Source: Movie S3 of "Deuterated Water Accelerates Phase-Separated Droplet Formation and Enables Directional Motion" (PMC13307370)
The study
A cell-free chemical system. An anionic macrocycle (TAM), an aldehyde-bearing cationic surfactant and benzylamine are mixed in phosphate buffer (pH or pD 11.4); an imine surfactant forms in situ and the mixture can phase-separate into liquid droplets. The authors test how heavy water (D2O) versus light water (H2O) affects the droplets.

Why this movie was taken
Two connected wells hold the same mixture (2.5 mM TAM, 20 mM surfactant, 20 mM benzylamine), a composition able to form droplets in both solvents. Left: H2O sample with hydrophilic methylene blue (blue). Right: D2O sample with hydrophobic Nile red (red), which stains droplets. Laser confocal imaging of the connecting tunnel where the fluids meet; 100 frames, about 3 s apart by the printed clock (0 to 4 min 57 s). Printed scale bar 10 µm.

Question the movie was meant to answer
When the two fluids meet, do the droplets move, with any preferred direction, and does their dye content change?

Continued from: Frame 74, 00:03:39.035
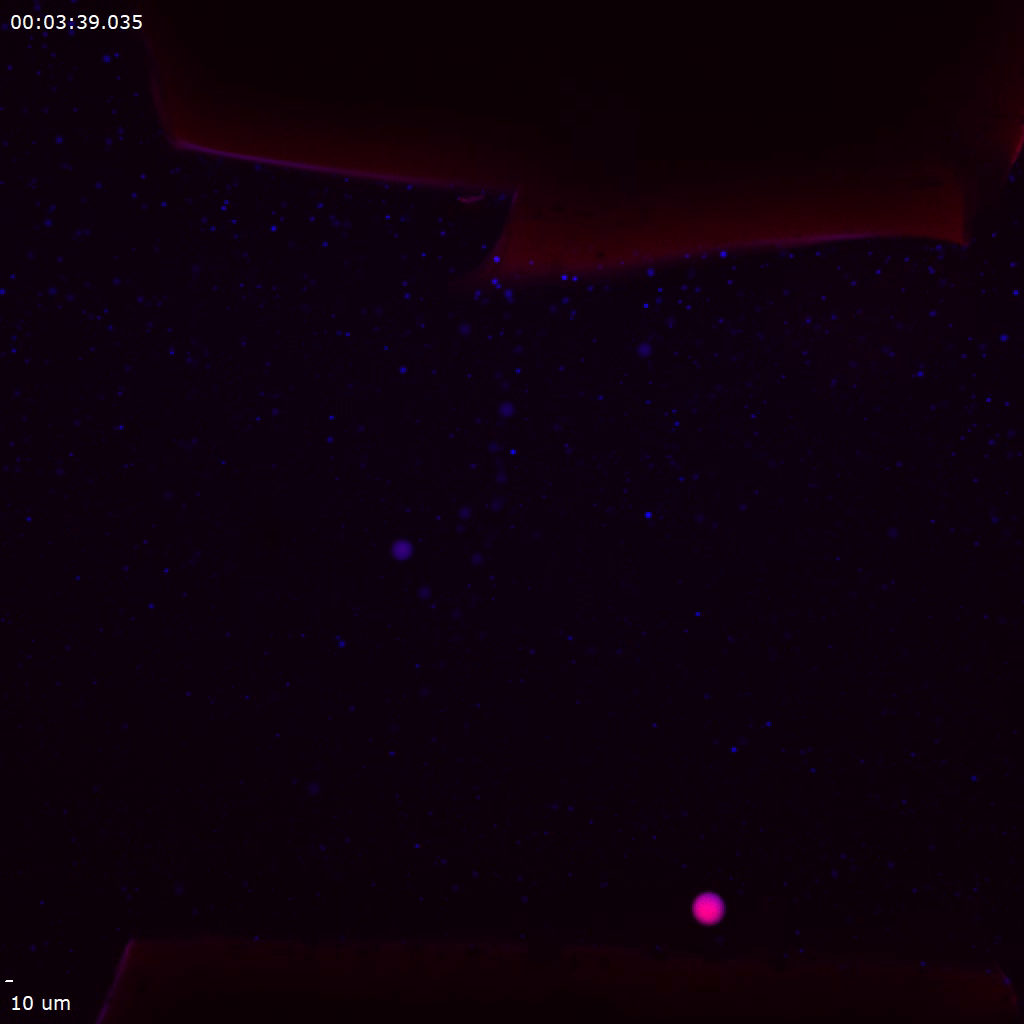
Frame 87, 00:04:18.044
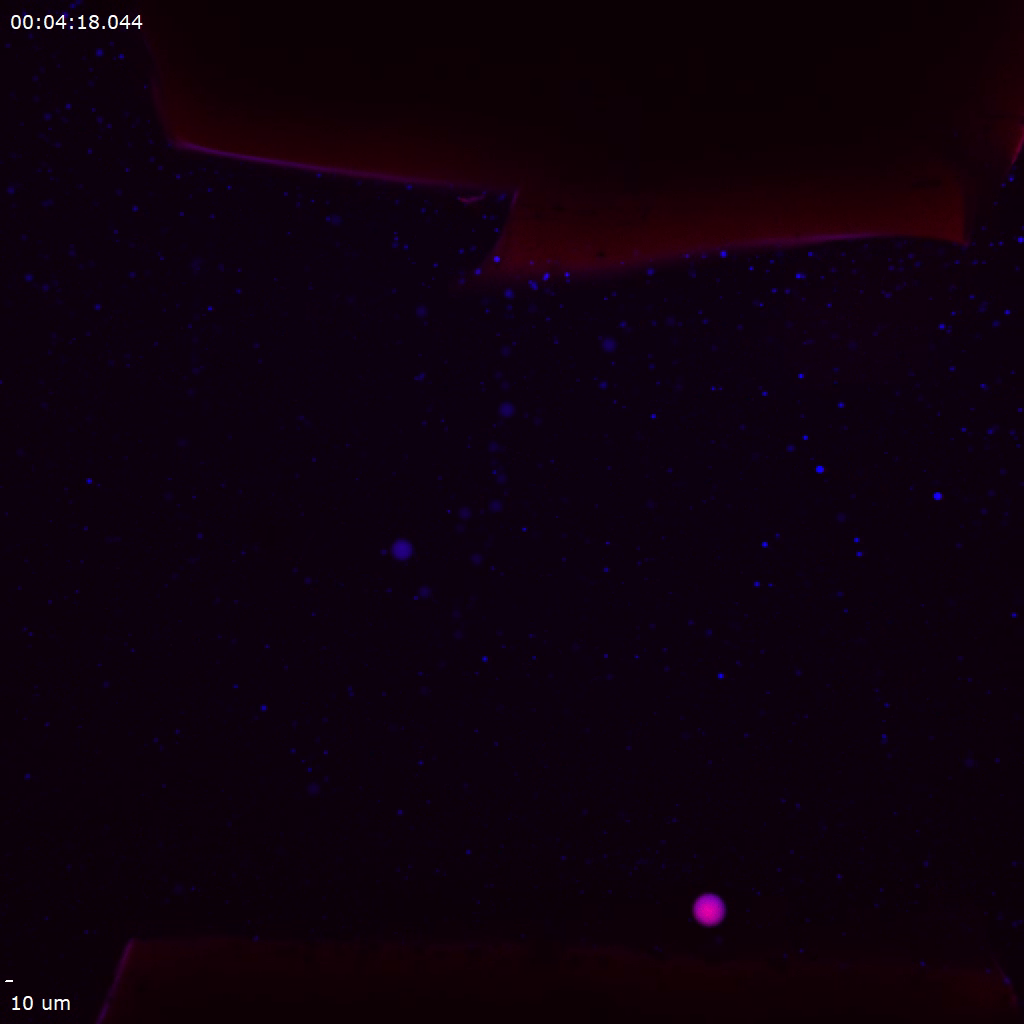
The largest droplet now changes through its core as well as its rim: Nile red dims gradually while methylene blue rises, with no visible change in size. Its contents therefore appear to be catching up with the small droplets without the droplet dissolving. Bleaching or Nile red loss could explain the dimming; energy transfer to incoming methylene blue is another possibility, since its absorption overlaps Nile red emission. The attached mid-tunnel droplet shifts slightly further toward methylene blue.

From about 240 s, brighter methylene blue droplets arrive from the D2O side, so the thinning I noted looks like a patchy supply rather than steady settling. One probable track covers about 50, then 42 µm per 3 s, veering toward the corner at the H2O mouth. The blurred droplet slows to nearly 4 µm per 3 s, and the largest shifts only about 2 µm. Fading bulk flow still explains this motion without isotope-driven propulsion.

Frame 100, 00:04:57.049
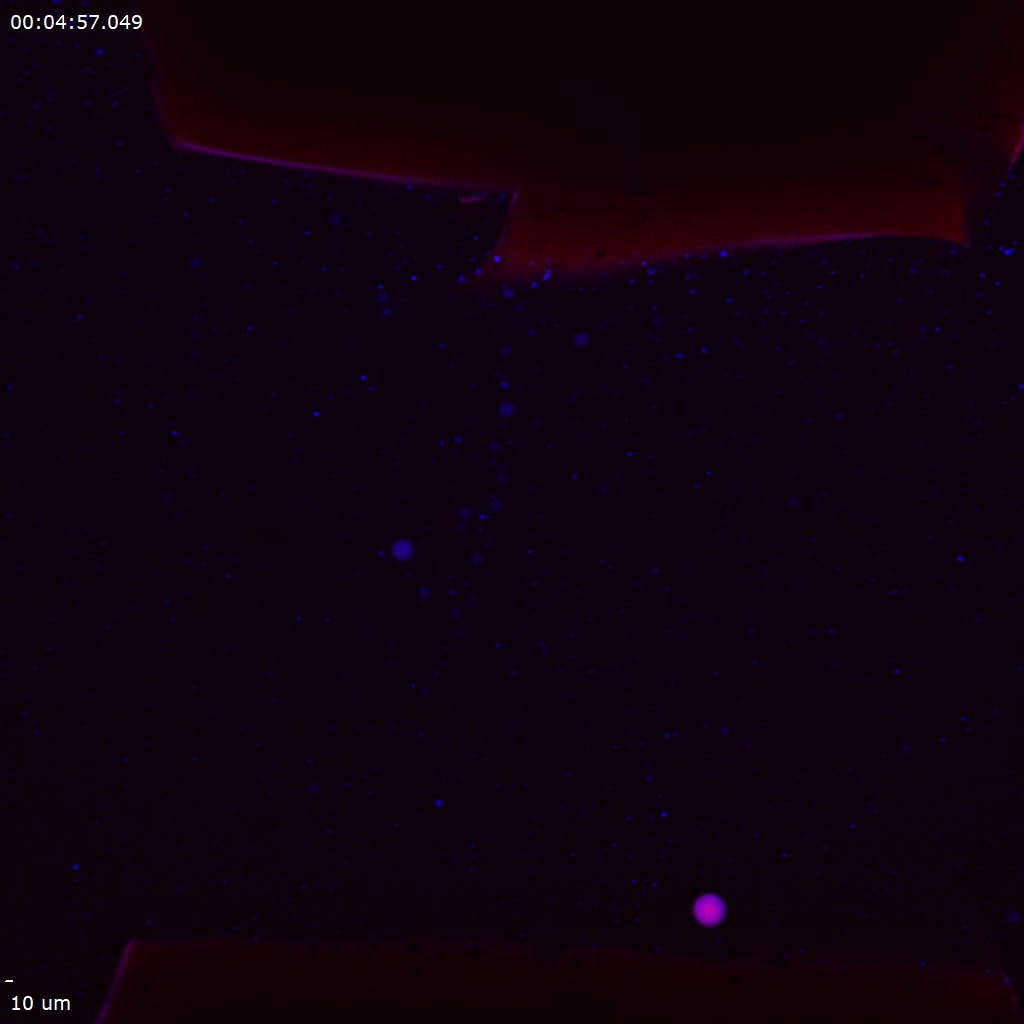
The largest droplet is still exchanging dye rather than dissolving. Its core keeps losing Nile red signal and gaining methylene blue, so core and rim look more alike, while its size and position hold. Continued uptake from mixed fluid probably explains the methylene blue rise. Bleaching could contribute to the Nile red fall, because this droplet has stayed under the laser, but could not add methylene blue. The attached mid-tunnel droplet barely changes, perhaps because it is near balance with its surroundings.

The patch of brighter methylene blue droplets passes on or fades. Two probable tracks slow from about 55 to 40 and 42 to 32 µm per 3 s while blurring, suggesting drift out of focus into slower fluid. Another in mid-tunnel still covers roughly 45 µm per 3 s, and the blurred droplet about 3 µm, all toward the H2O well.

By the end, the evidence supports reversing bulk flow and dye exchange between surviving droplets and mixed fluid, with no demonstrated isotope-directed migration.

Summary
Benzylamine condenses with the surfactant's aldehyde to form a cationic imine surfactant. Its association with the anionic macrocycle TAM probably drives the separation of surfactant-rich droplets. At 0 s the H2O and D2O samples are still apart: methylene blue fills the H2O fluid and some puncta, while Nile red is concentrated in the D2O droplets. The D2O front creeps forward until about 12 s. The samples join by 15 s, when H2O fluid has surged into the D2O side and the largest droplet is probably already rebounding. From 18 s the flow carries D2O droplets toward the H2O well, fading in mid-tunnel from about 140 µm per 3 s near 80 s to about 60 near the end. From about 69 s returning fluid brings methylene blue, and its puncta dominate the tunnel by 141 s. The attached mid-tunnel droplet follows its surroundings: it loses methylene blue and gains Nile red from 21 to 45 s, holds steady to about 75 s, then reverses and is dominated by methylene blue by 180 s. The largest droplet, roughly 45 µm wide, gains methylene blue from about 100 s, first on its D2O-facing side. Its width in that channel falls by only about 5% by 297 s, so dye exchange does not require a droplet to dissolve.

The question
The movie answers this partly. The droplets do move, and after the brief surge at 15 s their lasting direction is from the D2O side toward the H2O well (18 to 297 s). The cause is not resolved. The D2O front already moved this way before contact (0 to 12 s), and the later motion fades and varies with position like bulk flow. An isotope contribution is neither shown nor excluded. A companion recording with droplets, which may be the D2O-only control, shows brief drift the other way and then near standstill, but it starts with the samples already joined, so the two are not matched for pressure.

Dye content clearly changes: stationary or nearly stationary droplets gain methylene blue relative to Nile red (compare 54, 141 and 297 s). Bleaching alone is an unlikely cause of the Nile red fall, because the attached droplet held its signal from 39 to 75 s under the same scanning, but fresh dye may have masked it then. The companion's attached droplet changes the same way, so this exchange need not depend on the isotope gradient.

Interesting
1. The tunnel walls gain signal in the Nile red channel, faint at 0 s and clearer at 141 and 297 s. It spreads inward from the wetted face, and the H2O-side wall gains it only after D2O fluid arrives. The wall may absorb hydrophobic dye and so drain it from the droplets; silicone (PDMS) channels are known to absorb Nile red [PMC7961674], though the wall material here is not stated. Confidence: high for the gain, moderate for the cause. Test: use coated or glass walls, and Nile red without droplets.

2. Small droplets change dye content before the largest, which loses Nile red first on the sides facing the passing fluid. This suggests exchange limited by surface area and internal diffusion. Confidence: moderate, since droplets differ in exposure and attachment and the largest one's Nile red signal is clipped until about 220 s. Test: apply a uniform dye step to droplets of known size at lower laser power, and measure internal diffusion by photobleaching recovery.

3. Methylene blue, though hydrophilic, ends up concentrated in droplets above darker fluid. This cationic dye may bind anionic TAM. Confidence: high for the enrichment in the largest droplet, low for the mechanism. Test: measure partitioning while varying the TAM-to-surfactant ratio, salt and dye charge, in each water.

